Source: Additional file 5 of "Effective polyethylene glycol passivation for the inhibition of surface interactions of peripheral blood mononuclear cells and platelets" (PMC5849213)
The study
The authors graft a polyethylene glycol layer (mPEG2000) onto glass cover slips and film freshly isolated human peripheral blood mononuclear cells (PBMC: lymphocytes and monocytes), with residual platelets, to test how the cells interact with the surface. Bare piranha-cleaned glass and BSA-coated glass are the comparison surfaces, and blood is collected with citrate, EDTA or heparin.

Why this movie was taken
It is the example for PBMC from heparin-treated blood on a PEG-coated cover slip (representative of 5 repeats). Unlabelled primary cells in serum-free RPMI medium, 37 °C, 5% CO2, in a chamber 0.8 mm high whose floor is the coated cover slip. Single-panel bright field, 63× oil objective; no fluorescent markers. Filming began within 3 min of adding the cell suspension. Printed clock runs from 0h2m4s to 1h6m44s, about 4 s per file frame (about 8 s per distinct image). Scale bar 10 µm; field about 100 µm wide.

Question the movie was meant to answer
How do PBMC and platelets from heparin blood behave on this surface over about an hour, in shape, spreading, attachment and movement?

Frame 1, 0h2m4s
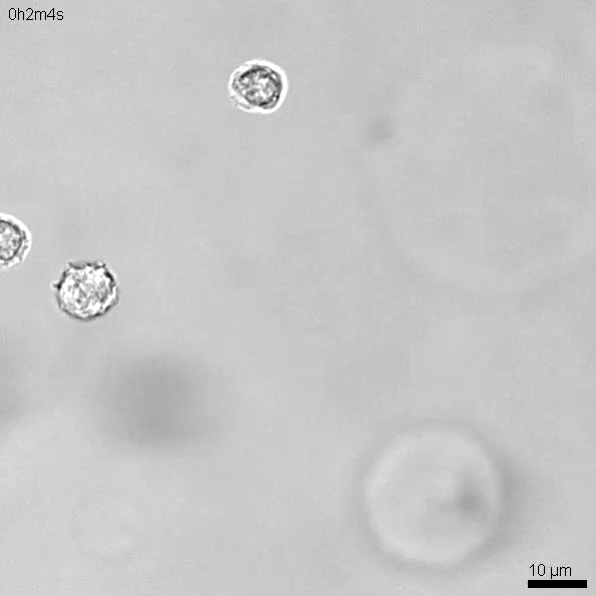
Freshly isolated human lymphocytes, monocytes and leftover platelets are settling onto glass carrying a hydrated PEG layer. In blood these cells stay round and non-adherent until a receptor, often an integrin, finds a ligand. Actin then drives protrusions, and the cell flattens, grips and may crawl. Bare glass usually triggers this through adsorbed protein, or by direct contact when serum is absent. PEG normally keeps protein off and so should offer little to hold. The anticoagulant may matter too: citrate and EDTA chelate the calcium and magnesium that integrins and platelets need, whereas heparin leaves these ions in place during collection, although RPMI medium supplies both ions again afterwards. The movie asks whether such cells stay passive here or attach, spread and move.

At about two minutes the population is still arriving. Three cells lie near the focal plane, probably at or close to the coating, while the broad pale disc is most likely a cell still sinking through the medium; the diffuse dark patches are more likely debris far from focus. The three cells are compact, and the two lying fully in view are about 9–10 µm across, with no flat lamella. One has a short-spiked, ruffled edge, so its cortex may already be active; it could be a monocyte or an activated lymphocyte, but shape alone cannot decide. No platelet is clearly resolved, and one frame cannot show whether any cell is attached.

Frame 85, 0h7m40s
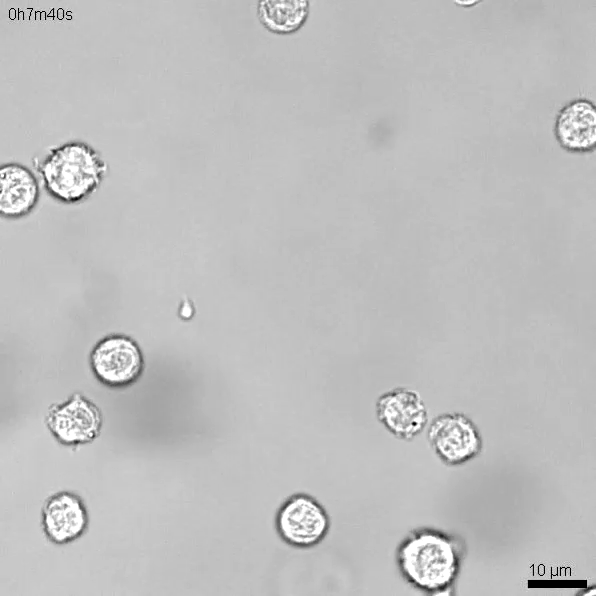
The mononuclear cells have mostly settled but stay unanchored, as expected if the PEG layer gives their integrins little to grip. Blurred discs sharpened into cells as they sank, so three cells became about a dozen, all still compact and without a flat lamella. They drift the same general way at unequal rates, up to about 20 µm in 5.6 minutes for the ruffled cell; this shared direction suggests slow flow in the medium rather than crawling.

Cortical activity continues without spreading. The ruffled cell's spikes and veils keep changing position, probably through actin remodelling, though rotation may contribute, and a lower-left neighbour has roughened too. Neither gains visible purchase.

A body 2–3 µm wide, probably a platelet, also settled into focus. Its short tail swings round as it drifts, so it tumbles freely rather than adhering.

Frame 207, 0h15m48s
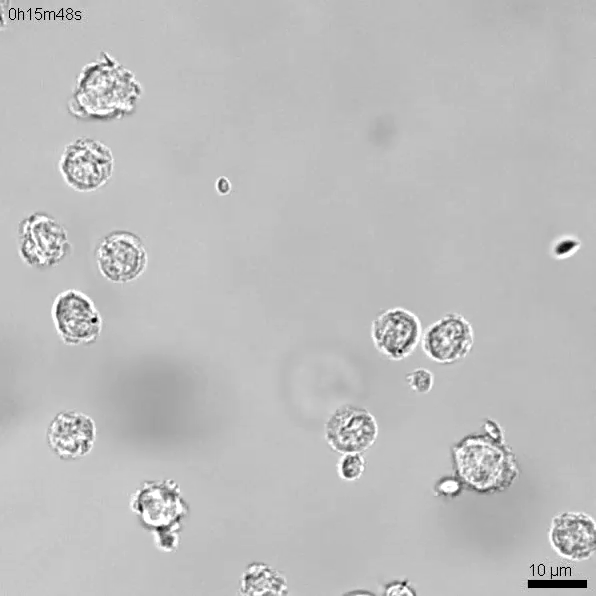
The mononuclear cells remain unanchored on the PEG layer, but some are gaining platelets, so adhesion here is between cells rather than to the surface. Cells and a free platelet all drift the same way, about 13–22 µm in eight minutes, and none stalls or flattens. The upper-left ruffled cell, now more lobed, is still remodelling its cortex without traction.

Small bodies, probably platelets, sink in and stay beside two cells. The large lower-right cell has carried one for over five minutes while moving, and a smooth round cell catches another at about 12 minutes, which puts out thin spikes and follows it. By contrast, two mononuclear cells touched and then separated. Platelet P-selectin binding leukocyte PSGL-1, a calcium-dependent bond known from other work, is a likely tether, but the movie cannot identify it.

A cell entering at the lower left has ruffles at one end and a darker, knobbed stalk at the other, joined to the body by a neck. This is the front-to-rear shape of a polarised lymphocyte, so the stalk is more likely its own uropod than a platelet, though a platelet could sit on its tip.

A free platelet bearing short spikes, probably filopodia, looks partly activated yet still drifts without gripping the coating.

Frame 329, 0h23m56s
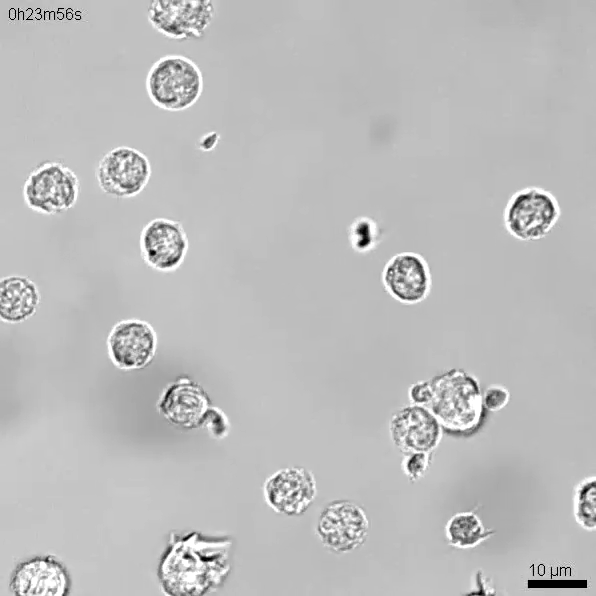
The platelets now link mononuclear cells into a small aggregate, while the PEG layer still gives none of them a visible foothold. The large cell with platelets on two sides and the smooth cell trailing its own platelet come together by about 21 minutes and stay together, pivoting about each other. A small body, probably a platelet, sits at the junction and may bridge them. Two bare mononuclear cells, side by side at the start, instead drift about 23 µm apart, so proximity alone does not bind them. The new aggregate barely moves afterwards, but several single cells slow too, so surface anchorage is not shown.

The lower-left tailed cell folds its knobbed stalk against itself, re-extends it, and swings it from below to the side, with ruffles and lobes elsewhere on the body. A part that folds and re-forms with the cell behaves like a uropod, the contractile rear of a polarised lymphocyte, which in T cells concentrates adhesion receptors such as PSGL-1 [PMC3619129].

A smaller body with thin spikes, perhaps an activated platelet or platelet clump, and a newly arrived cell with broad pointed veils, possibly a monocyte, both have active cortices. Yet neither flattens, and both keep drifting, so protrusion without substrate grip continues.

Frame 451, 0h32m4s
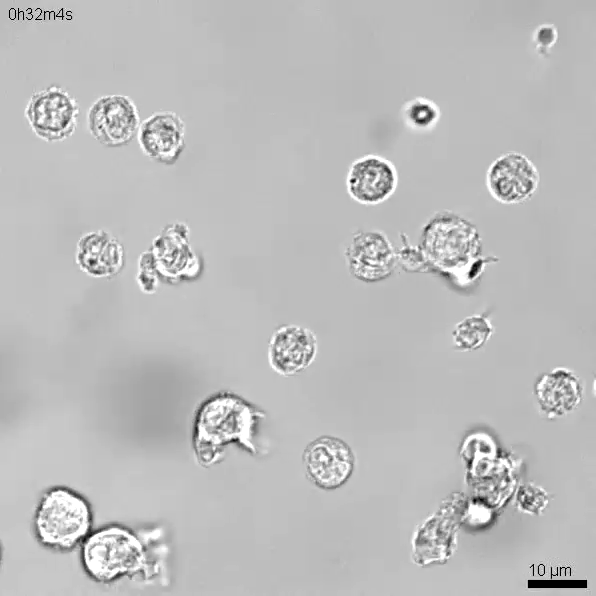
The platelets still hold the aggregate together, and the PEG layer still holds nothing. The large and smooth cells stay close until about 29 minutes, then part by a few micrometres with a spiked platelet spanning the gap, which strengthens the idea that platelets are the bridge. The aggregate's earlier pause was not anchorage, since it has now drifted about 26 µm the same way as its unattached neighbours.

The veiled cell, probably a monocyte, shows vigorous protrusion without lasting grip. It rounds up, extends a process to a neighbour near 28 minutes, stretches to roughly 20 µm, then shortens again by 31 minutes. Actin assembly followed by myosin contraction could drive this. It travels no farther than the neighbour it touched, which separates again, so it is carried rather than crawling.

More active, veiled or spiked cells arrive: one carries small bodies, probably platelets, beside an elongated cell; another stays against a round cell for about four minutes, with no clear platelet between them.

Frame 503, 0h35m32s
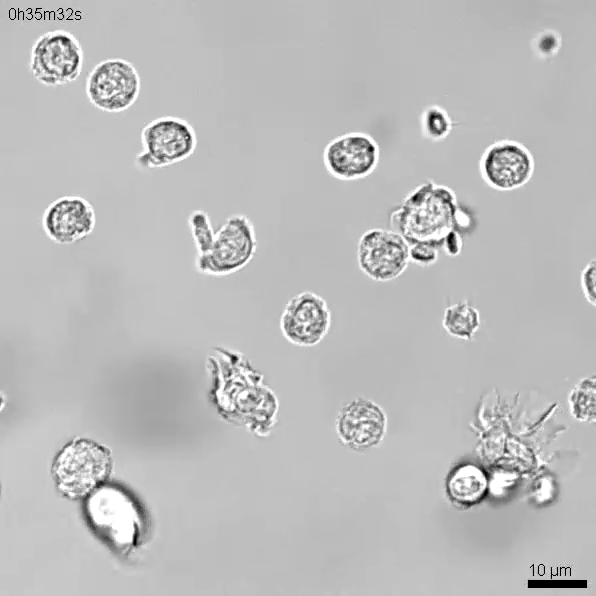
The mononuclear cells increasingly polarise and protrude on the PEG layer, but none shows lasting spreading. The probable monocyte cycles quickly: it stretches to nearly 20 µm by about 33 minutes, bends, rounds up under a crown of spikes, then elongates again. Actin-driven extension and myosin contraction without firm adhesion would explain such fast reversal.

The tailed cell, now in the upper-left group, pulls its stalk out into a blunt finger and moves steadily about 9 µm with the finger behind it, which is where a uropod belongs in a migrating lymphocyte. Its nearest neighbour drifts the other way, so shared flow does not explain its path; active movement is likely, though tumbling or local flow could contribute over so short a time.

The platelet-linked large and smooth cells close their gap within a minute and stay together, strengthening the tether idea. In the lower-right cluster, the elongated cell rounds up while its veiled partner fans out long, thin processes, perhaps probing the coating. The lower-left pair still moves together, even as one member extends and withdraws a thin veil.

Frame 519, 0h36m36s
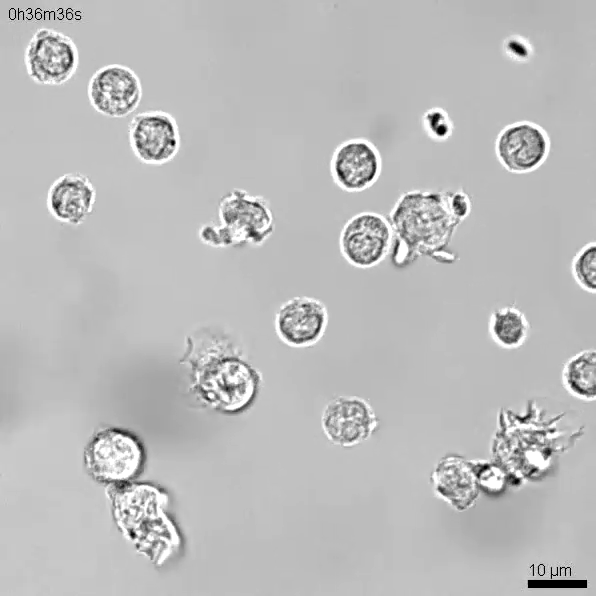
Protrusion continues to outrun adhesion: cells with active cortices push out and withdraw processes within tens of seconds, yet none shows lasting spreading on the PEG. The probable monocyte rounds up under short ruffles, stretches to a point, then by 36.5 minutes rounds again and unfurls a broad, thin veil from one side. This suggests fast actin turnover with little traction, though the veil could be briefly touching the coating.

In the lower-left pair, one member swings a pointed process toward its partner, withdraws it and elongates the other way; the two stay joined. In the lower-right cluster, the round cell becomes rough and puts out a short, dark knob that meets a small bright body, probably a platelet, on the spiky cell, so its own membrane and a platelet both seem to take part in the link.

The tailed cell swings its blunt finger to the opposite side from its ruffles and moves about 5 µm. A neighbour in the upper-left group absorbs a short tail of its own while shifting toward it. Smooth round cells also wander 1–4 µm in different directions, within reach of thermal motion for unattached cells, so a shift over one minute cannot by itself show active movement.

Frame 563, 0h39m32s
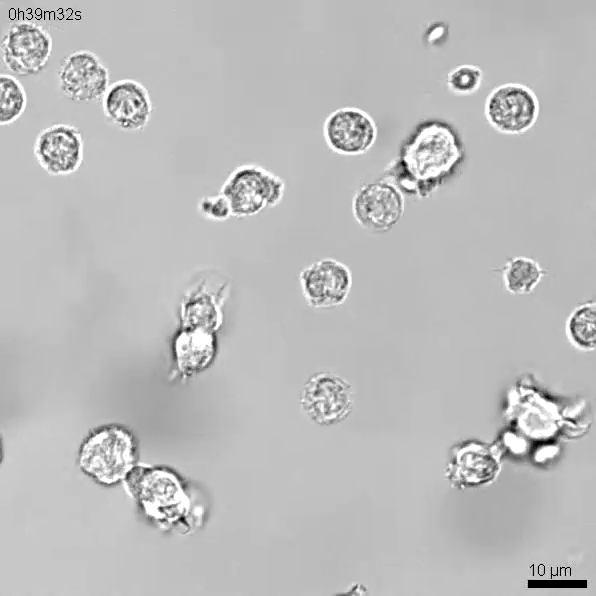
Platelet bridges keep holding as the mononuclear cells reshape, so attachment remains mainly cell to cell. The large platelet-bearing cell, broad and angular at first, puts out a thin veil and a long process by 37 minutes, then contracts within about half a minute and stays compact. Its sudden brightness probably means it became thicker or lifted out of focus. An elongated platelet briefly spans a gap of a few micrometres to the smooth cell before they draw together again. Platelets end up mostly on the side facing that cell; rotation, or movement of their receptors to one pole, could do this.

The probable monocyte ruffles, stretches to about 22 µm, then shortens with a narrow waist, consistent with cortical contraction. In the lower-right cluster, a narrow tether and platelets persist as long processes come and go.

Most cells drift about 5–8 µm the same way, but the lower-left round cell moves only about 1 µm while its partner throws out and withdraws branched processes. Brief surface contact could hold this pair back, though its weight or local flow could too.

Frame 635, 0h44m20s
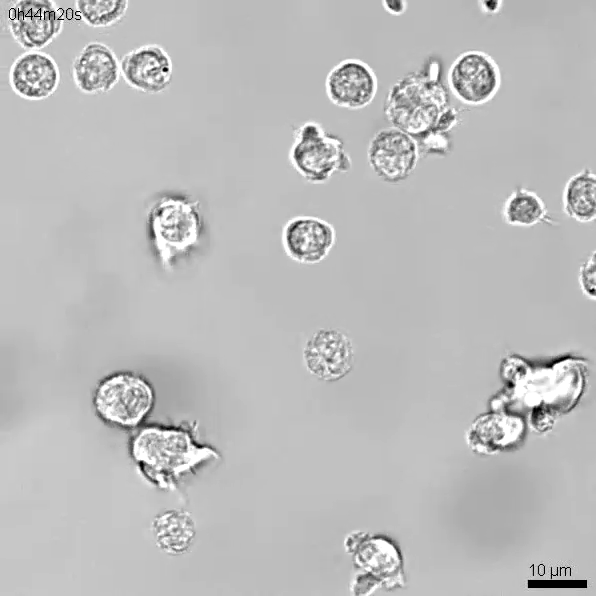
The veiled mononuclear cells keep rebuilding their cortex faster than they gain grip, while contacts between cells persist. In the lower-right cluster, the veiled cell pulls into a point, rounds up, then by 42 minutes fans out a thin veil with straight ribs, probably filopodia. It contracts to a spindle within about 90 seconds, suggesting actin extension followed by myosin contraction. A rounded platelet on it stays joined to its partner by a narrow stalk that tapers into the partner's body, so part of this link is probably the partner's own membrane. Another probable platelet comes loose, shows spikes, looks smooth and returns to the cluster, so some contacts are reversible.

The tailed cell shows the clearest active movement: it travels about 14 µm, mostly across the drift and toward the large-cell aggregate, with its stalk mainly behind it, while smooth cells around it drift about 7–8 µm up the field. A second tailed cell enters at the bottom near 42 minutes with ruffles and a knobbed stalk. The probable monocyte shifts about 18 µm as it changes from spiked to veiled to compact, but some round upper-left cells drift up to about 15 µm, so flow could account for that.

The lower-left round cell now moves about 9 µm with its reshaping partner, so its earlier pause was not lasting anchorage.

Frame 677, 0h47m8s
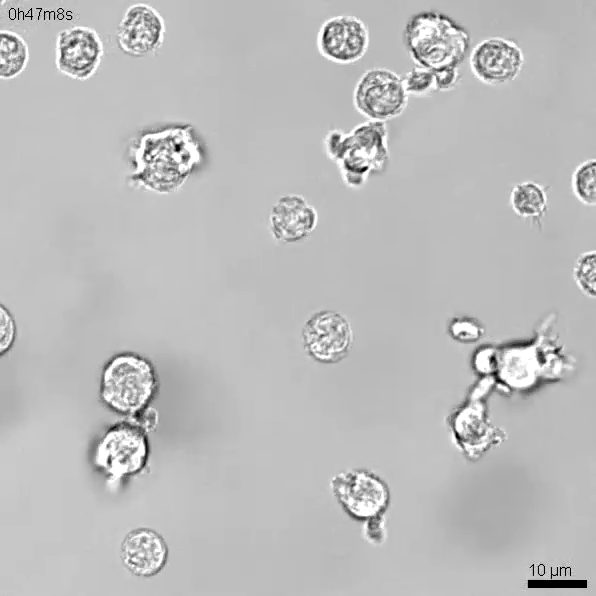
The cell contacts are being stretched without breaking, so they behave as real tethers. In the lower-right cluster, the partner cell roughens and moves off until only a stalk about 5 µm long joins it to the rounded platelet on the veiled cell. The stalk widens into the partner's body while that cell throws out lobes at its far pole, so it is probably the partner's uropod gripping the platelet, though an elongated platelet could form part of it. The veiled cell keeps throwing out veils and spikes. A free probable platelet appears nearby, turns spiky, then looks smooth and oval within a minute.

In the upper aggregate, the large and smooth cells part by about 3 µm with platelets spanning the gap. The first tailed cell moves on across the drift and reaches the smooth cell, but no lasting bond is shown. The newer tailed cell, below centre, moves up about 10 µm with its stalk trailing below.

The probable monocyte stretches to about 20 µm, rounds up, bends, elongates and contracts again, as actin extension and myosin contraction without firm adhesion would allow. It shifts about 12 µm, but the non-protruding smooth cell of the aggregate moves about 10 µm, so crawling remains unproven. The reshaping lower-left cell folds into lobes, then compacts, still beside its round partner.

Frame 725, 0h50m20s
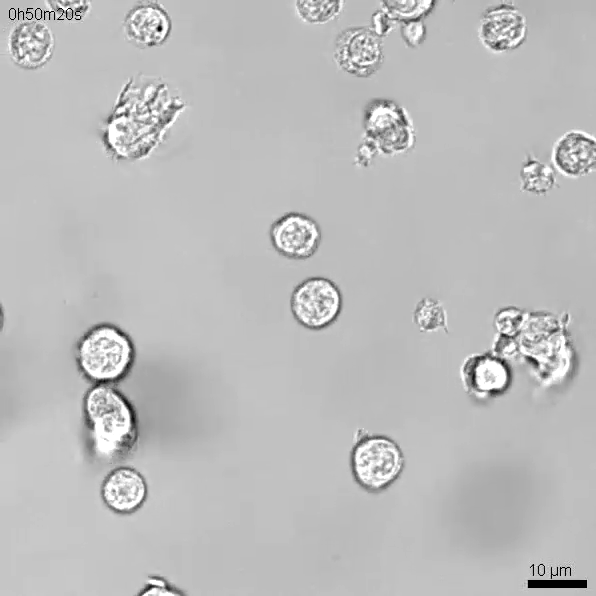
A lower mononuclear cell reverses its polarity, which shows that its tail is its own cytoplasm. Between about 48.7 and 49.8 minutes the trailing stalk swells while the body pours into it through a waist, giving a dumbbell; the cell then rounds up where its tail had been, leaving only a small knob on the opposite side. Myosin contraction at the old front probably drives this flow.

The lower-left cell polarises around its contact with its round partner: it keeps a narrow neck there and makes nearly all its protrusions on the far side. A looped veil, branched processes and paired thin fans follow one another within about two minutes, then it contracts to an oval. The neck may act like a uropod, which carries adhesion receptors in other leukocytes, but tension at the joint could also shape it.

In the lower-right cluster, the stretched tether shortens instead of breaking. The partner swings round, elongates, then ends up round beside the tether and the veiled cell's platelet. In the upper group, the first tailed cell moves past the smooth cell to about 4 µm away without bonding. The free platelet becomes and stays spiky, yet drifts about 6 µm. The probable monocyte narrows to one long spike, then fans out a ragged veil, without lasting spreading.

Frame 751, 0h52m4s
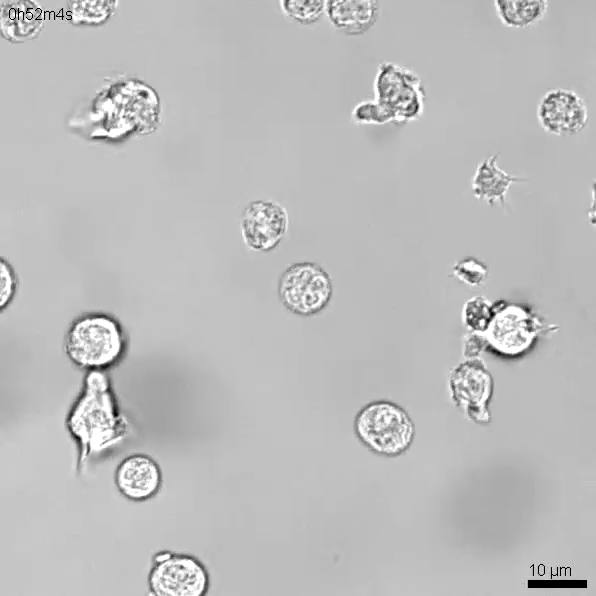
The lower-right cluster shows its tether carrying load and recovering. The round partner moves away from the veiled cell within about 30 seconds. The link between them draws out into a pale stalk about 5 µm long, then shortens and thickens by 52 minutes without breaking. A constriction at times sets the link off as an oval body, so a deformable platelet held at both ends is possible; but the partner pushes out lobes on the side away from it, which fits a knobbed uropod of the partner gripping the veiled cell's rounded platelet. The veiled cell narrows, fans out again and rounds up, so both cells' shape changes probably pull on the tether.

The lower cell that lately reversed its polarity lengthens, forms a blunt tail opposite its earlier knob, then absorbs it within about a minute, so it can build and dismantle a rear quickly.

The lower-left cell keeps its neck and its far-side protrusions. The probable monocyte withdraws its veil and re-extends elsewhere.

Two free spiked bodies, perhaps activated platelets or clumps, rework their spikes while moving 8–10 µm, still without lasting grip on the PEG.

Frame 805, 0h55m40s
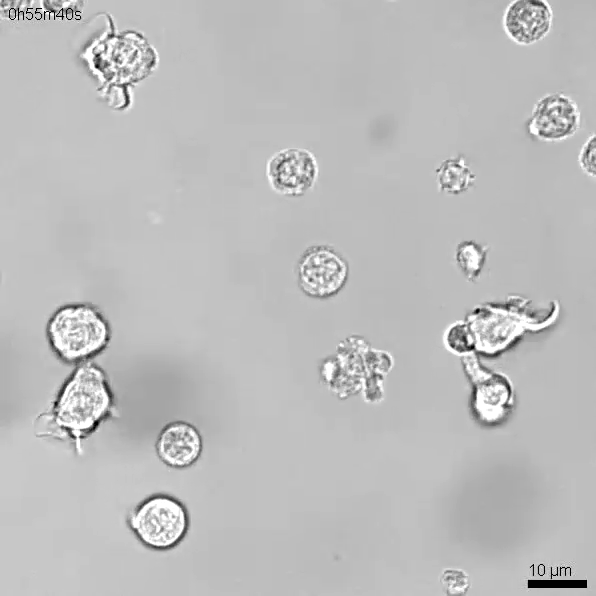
A mononuclear cell that had rounded up polarises again, and does so vigorously, without becoming anchored. Below centre, the once-tailed cell first roughens and becomes angular; by about 54.5 minutes it has rebuilt a knobbed tail on one side, and by 55.5 minutes the rest of its body has opened into a rosette of rounded lobes. Blebs driven by myosin contraction or actin-filled lobes could both explain this; early cell damage is also possible. It shifts about 11 µm, little more than passive round cells nearby, so traction is not shown.

In the lower-right cluster, the tether lengthens, shortens and lengthens again as the partner swings and rounds up. At full stretch it runs smoothly into the partner's body, and at other times a constriction sets it off as an oval, so it is probably the partner's uropod rather than a platelet alone. The veiled cell fans out, then narrows into a long curled process facing away from the tether.

The lower-left cell still protrudes mainly away from its partner, though lobes also emerge sideways, and its neck thickens and merges into a broad taper, so this contact region is being remodelled too.

The larger free spiked body withdraws its long spikes but keeps short ones and still drifts.

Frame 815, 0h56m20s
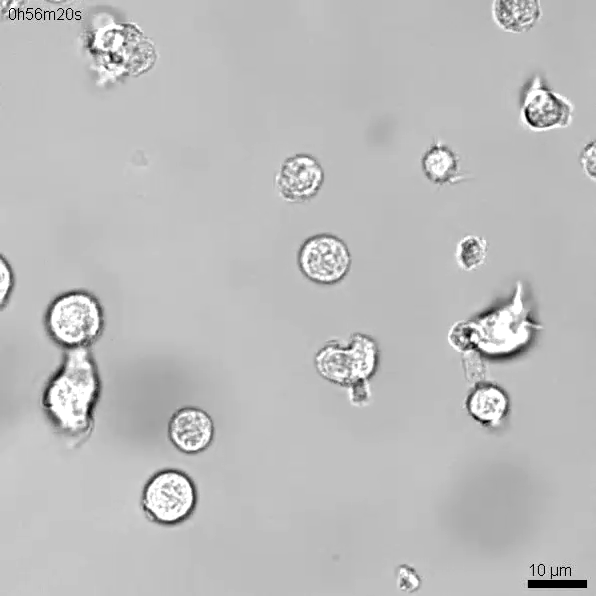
The lobed cell below centre draws most of its lobes back in, which makes early damage less likely and favours a contractile cortex that can still recover. Most lobes are gone within about 15–20 seconds, leaving a kidney-shaped cell with one stubby projection that persists; blebs re-lined by actin could retract this fast.

The lower-left cell lengthens, bunches into two lobes at its free end, then gathers into a pear shape. Its broad neck stays joined throughout, and its partner briefly becomes angular before rounding, so that cell's cortex also responds, perhaps to pulling.

In the lower-right cluster, the veiled cell absorbs its curled process, bulges and throws out new spikes, while the tether holds at about 5 µm. An upper-right cell, previously nearly round, extends a pointed process.

None spreads. A small body near the bottom moves about 8 µm sideways, against 2–5 µm for round cells, as a small unattached particle could.

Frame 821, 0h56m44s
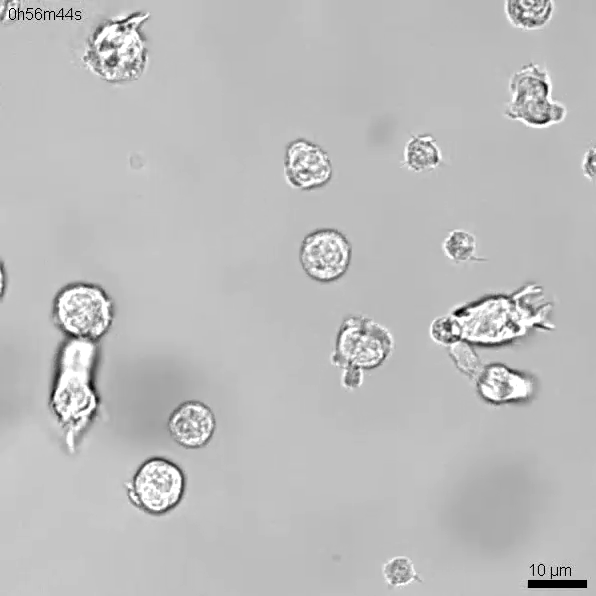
The platelet-linked cells in the lower-right cluster polarise away from their shared contact. The veiled cell lengthens from about 13 to 16 µm and splits its spikes into branched processes at the pole opposite its rounded platelet, while its round partner pushes out a blunt lobe on the side away from the tether. The tether swings but stays about 6 µm long, so it holds while both ends reshape. The contacts may bias where actin or blebs push outward, though tension could also align the cells.

The lobed cell below centre keeps recovering: a side bulge appears and largely shrinks within about 16 seconds, and the cell rounds up with a paler rim. Its stub outlasts the lobes. Since this cell rebuilt the stub within the past few minutes, it is probably its uropod, though an attached platelet at the tip is not excluded.

The lower-left cell's neck becomes a smooth column, with granular contents and a new spike at the free end. The upper-right cell absorbs its point and gains a waist. Cells shift only about 1–3 µm, and none spreads on the PEG.

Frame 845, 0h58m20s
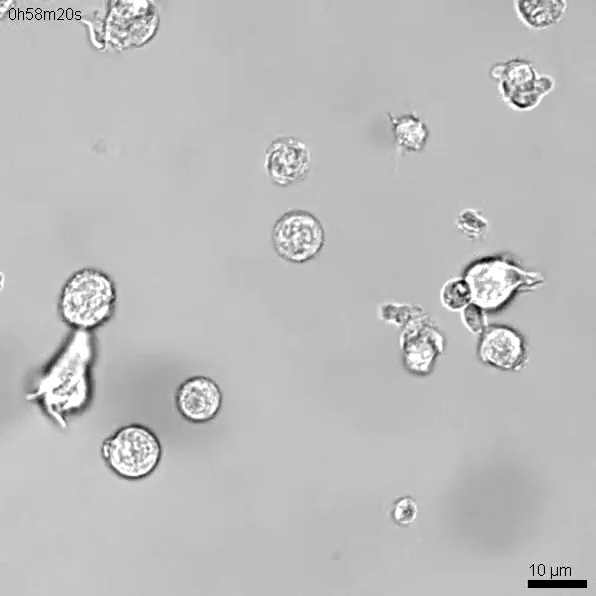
The lobed cell below centre now polarises and probably moves under its own power: its body shifts about 9 µm rightward in roughly a minute, bending and stretching with lobes at the leading side while the stub lengthens and swings round to trail behind it as a uropod would, then pauses. Nearby round cells drift 3–6 µm the opposite way, so shared flow fits poorly. This needs no firm grip: primary human T cells can swim in fluid, driven by rearward flow of their actin cortex [PMC12148041]. Brief traction or local flow could still contribute.

In the lower-right cluster, the tether shortens from a tapering stalk into an oval knob about 5 µm long on a narrow neck. Other cells' tails take the same shape, so this does not separate a uropod from a deformed platelet. The veiled cell swings about its contact, fans out, then contracts to one point.

The lower-left cell's neck thins and thickens without parting, while far-side veils and spikes keep turning over.

Two free, probably platelet bodies change from spiked discs to narrow profiles within 16 s and drift 4–10 µm. Correction: some earlier spiky-to-smooth changes may have been tumbling.

